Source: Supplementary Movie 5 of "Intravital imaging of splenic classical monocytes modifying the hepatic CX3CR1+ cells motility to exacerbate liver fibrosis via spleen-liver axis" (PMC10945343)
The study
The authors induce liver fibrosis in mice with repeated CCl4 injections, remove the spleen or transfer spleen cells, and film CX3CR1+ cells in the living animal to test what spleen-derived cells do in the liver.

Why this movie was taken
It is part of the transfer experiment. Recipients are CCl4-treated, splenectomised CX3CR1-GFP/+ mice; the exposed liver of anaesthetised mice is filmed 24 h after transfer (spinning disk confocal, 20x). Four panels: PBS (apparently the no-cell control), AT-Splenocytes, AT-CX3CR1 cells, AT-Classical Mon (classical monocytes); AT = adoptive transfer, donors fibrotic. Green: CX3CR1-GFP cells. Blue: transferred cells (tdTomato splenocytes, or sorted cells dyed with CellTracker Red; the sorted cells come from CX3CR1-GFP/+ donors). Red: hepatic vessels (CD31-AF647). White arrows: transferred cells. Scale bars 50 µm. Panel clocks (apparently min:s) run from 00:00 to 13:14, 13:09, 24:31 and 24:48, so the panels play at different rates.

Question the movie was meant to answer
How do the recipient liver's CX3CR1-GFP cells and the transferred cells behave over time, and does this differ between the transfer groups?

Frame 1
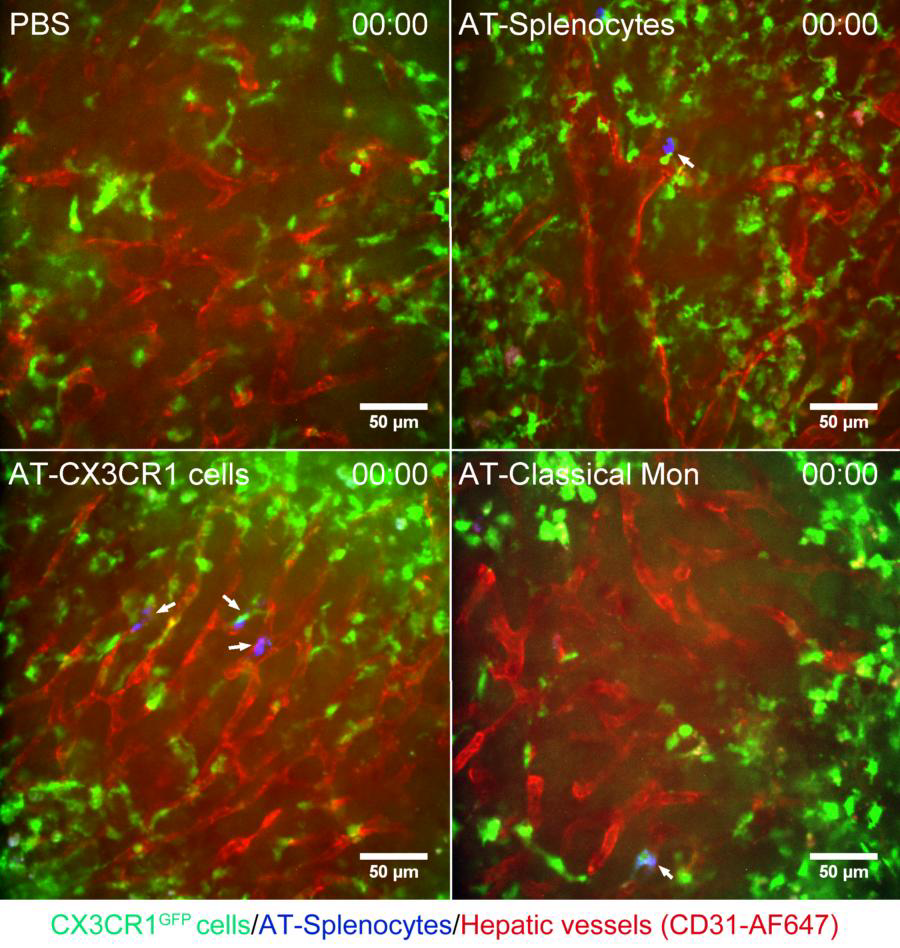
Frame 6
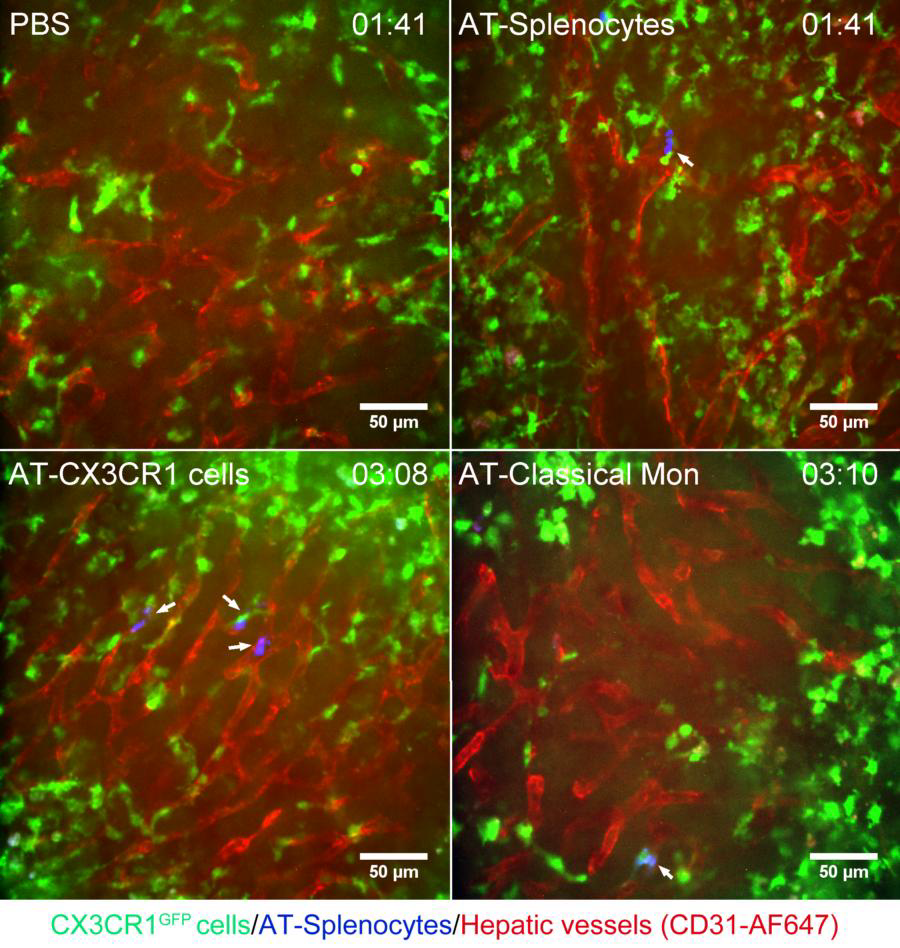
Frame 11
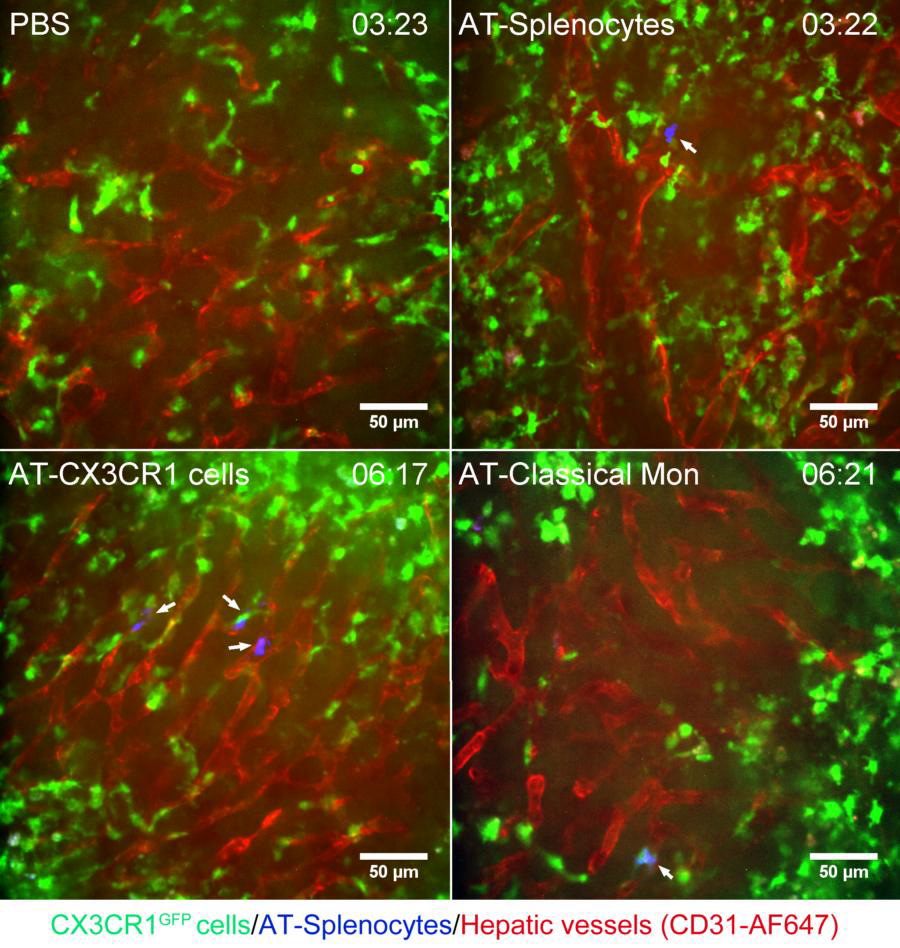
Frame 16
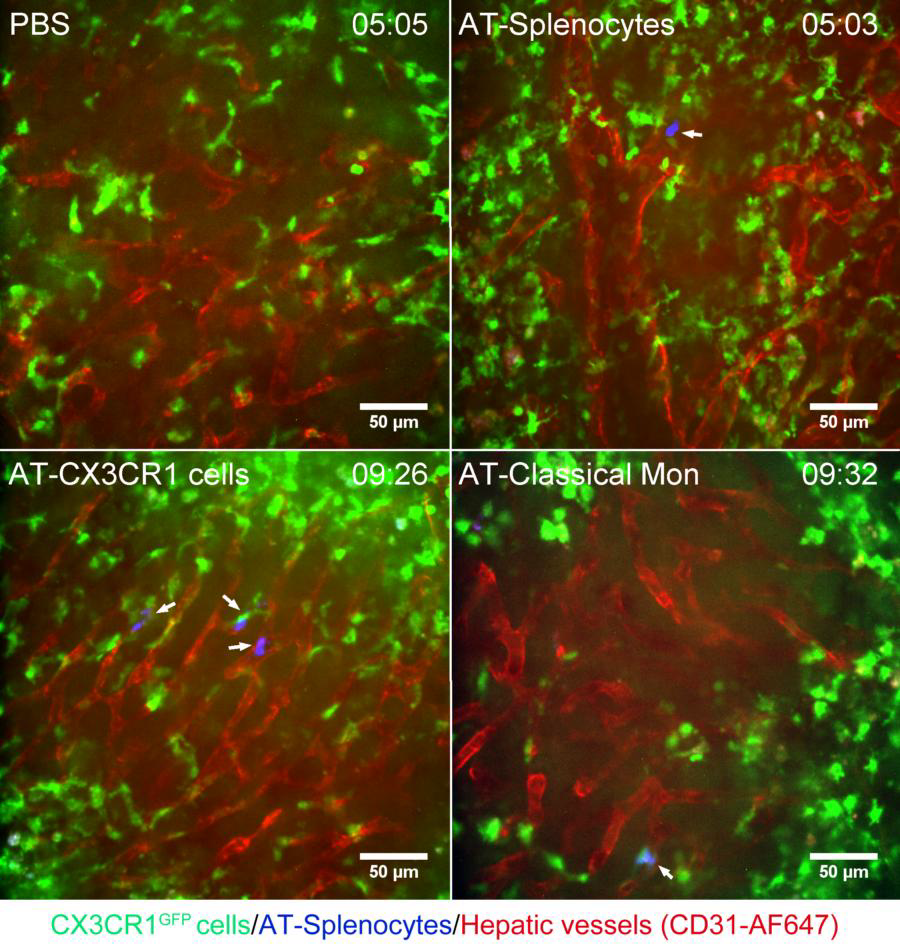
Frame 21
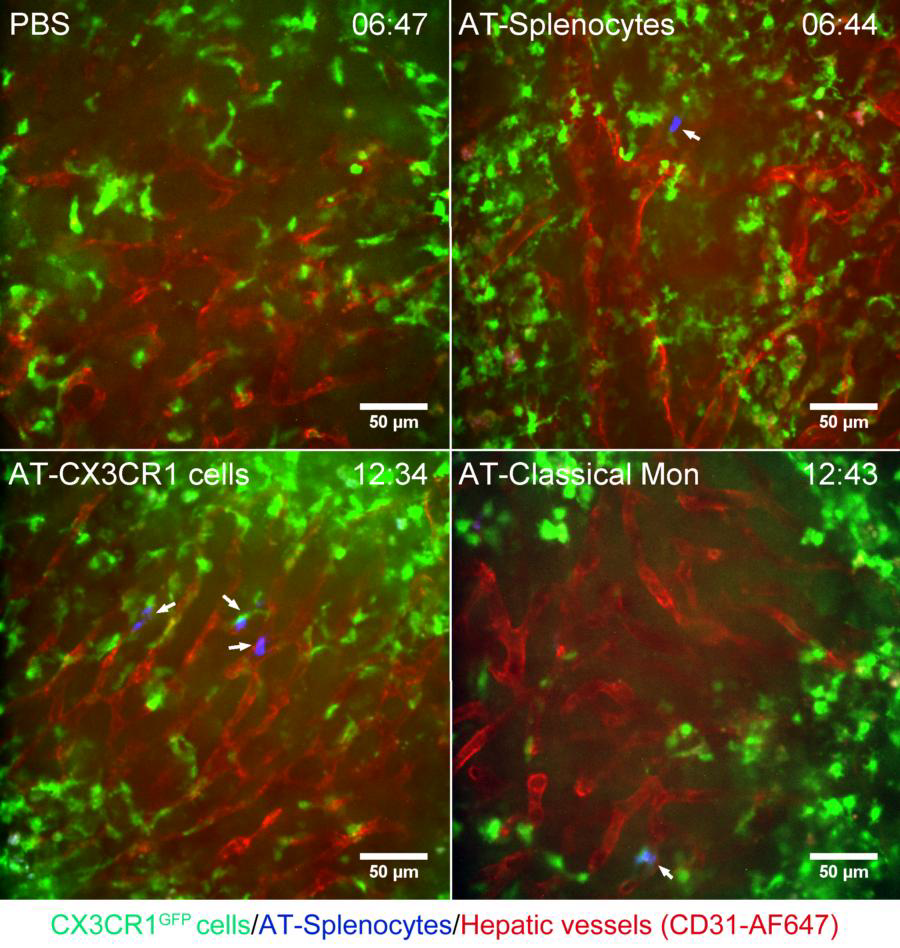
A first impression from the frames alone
Dye-marked donors never move, while the genetically marked donor migrates: some dyed cells may be recipient phagocytes holding donor material. Seen: all four dye-marked arrowed cells keep their sites for over 24 minutes. The one tdTomato splenocyte moves about 23 µm in 13 minutes, and recipient GFP cells crawl in the CX3CR1-cell field. Known: a transferred dye can pass to phagocytes when donor cells die, and liver macrophages clear such cells. Inference: the recipients are themselves CX3CR1-GFP/+, so GFP plus dye does not prove a donor. A sessile GFP+ dye+ cell could be a recipient macrophage that ate a donor, and a dye+ GFP-weak cell could be a Kupffer cell. The alternative is that sorted donors have truly settled into tissue within 24 h. Either reading changes what 'transferred cells in the liver' means here.

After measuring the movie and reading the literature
Transferred cells sit still; donor identity is unproven
All seven dye-labelled spleen cells filmed in two movies stay put in the scarred liver, as the paper already plots, but one of two genetically marked cells does too, so stillness cannot show whether dyed cells are living donors or host cells holding donor dye.

First, what failed and what could not be tested. The claim contrasts still, dye-marked donors with a migrating, genetically marked one. In the sister Movie 4 the genetically marked cell is still too, so 1 of 2 tdTomato cells moves. Deciding donor identity needs a congenic or macrophage marker on dye cells, a killed-donor control, or raw channels; none is available here.

The stillness is real: 7 of 7 dye-marked cells in two movies keep their sites. In Movie 5 the main CX3CR1-panel blobs move at most about 1.5 um in 24.5 minutes and the monocyte about 3 um, partly drift; whole-ROI centroids wander 3-4 um as lobes brighten. The tdTomato splenocyte travels 22 um in 13 minutes.

The paper plots this. Many tdTomato splenocytes are fully arrested and a minority move; sorted CX3CR1 cells and classical monocytes almost all arrest (Fig 5F-H; 1.17, 0.21 and 0.17 um/min). Dye versus genetic label is also monocytes versus mixed splenocytes, so motility cannot separate label artefact from cell type. One KikRed cell in Movie 11 is also still while detectable. I infer cell type as the main cause.

The identity doubt survives in altered form. AT-CX3CR1 donors were gated on GFP, yet 5 of 6 such dye cells (Movies 4, 5 and 6) are not clearly greener than their surroundings, much like the GFP-negative tdTomato reference (59 vs 51). The sixth abuts a green body offset from the dye. Fig S12B's split channel agrees. Against this, the left Movie 5 cell turns somewhat greener late (82 vs 65), the Movie 5 classical monocyte is clearly green, and Movie 7's has a green segment. An earlier apparent late rise in the right cell was my pooling of two cells; alone it stays at 52-63.

Three readings fit: donor GFP too dim at this display range (favoured, about 55%), dye in GFP-low host phagocytes (about 25%), or processed channels (about 10%). No engulfment is seen, and dye texture does not discriminate.

Label transfer to host macrophages is established: 5-15% of macrophages in vivo, genetic GFP included (PMC2726631). Figs S12-S14 were viewed; S9, S15 and S16 were not, and no calls remain.

Verdict: the contrast in Movie 5 is real, already reported and confounded; label transfer is an untested caution of a known kind. What remains is a small, checkable point: 5 of 6 GFP-sorted dye cells show no clear GFP.

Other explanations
(1) Dye held by GFP-low host phagocytes, e.g. Kupffer cells (about 25%). For: sessile, sinusoid-associated, lobed dye, weak green in 5 of 6 CX3CR1-sorted cells. Against: 0 engulfment events seen; no marker test; elongated whole-cell-like dye shapes in Movies 6-7.
(2) Dye held by GFP-positive host macrophages, the first reader's first version (under 10% in general). Could fit the Movie 5 monocyte, Movie 7's segment or the middle CX cell; most dye cells are not green.
(3) Channel processing hides donor GFP (about 10%). Blue background is near zero, so blue was probably thresholded; but cyan overlap survives in two cells.
(4) Frozen frames or drift: rejected; frames differ and processes change.

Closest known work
PMC10945343 (source, opened): same motility contrast, already plotted; label transfer not addressed in passages read.
PMC2726631 (opened), nearest for the interpretation: labels (dextran-SPION, BrdU, GFP) pass from implanted marrow stromal cells to host macrophages, 5-15% of macrophages, and an independent donor marker is advised. Same: host macrophages can carry donor label. Differs: stromal cells in Matrigel, not dyed monocytes in liver. It also shows genetic GFP transfers, so a genetic mark is not immune. Left as new: only the observation that 5 of 6 GFP-sorted dye cells here are not clearly green, with its cause untested.
PMC11063059 (abstract only): macrophages phagocytose transplanted HSC in zebrafish.
PMC6763726 (abstract only): monocytes phagocytose complement-coated MSC.
PMC4072804 (abstract only): intravital CX3CR1-GFP monocytes in liver granulomas.

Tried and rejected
Drift and frozen frames. Split by label type: failed in Movie 4. Dye texture as an engulfment test: dye CV 0.25-0.35 in CX and Mon cells vs 0.25-0.26 in tdTomato, not discriminating. A check green values for middle and right CX cells: pooled by overlapping windows, replaced by checks. Unfiltered fraction of bright-blue pixels with green >100 was 0.47 (Movie 6) and 0.26 (Movie 7), which runs against 'no GFP'; no filter for white or grey pixels (labels, box lines, scale bar) was applied, so it is uninformative. Some rotated Movie 6 views look cyan where blue and green overlap along the line of sight. Movie 10 red detected in 1 of 9 sampled frames, not a track. Crawling of recipient GFP cells in the CX field: not measured.

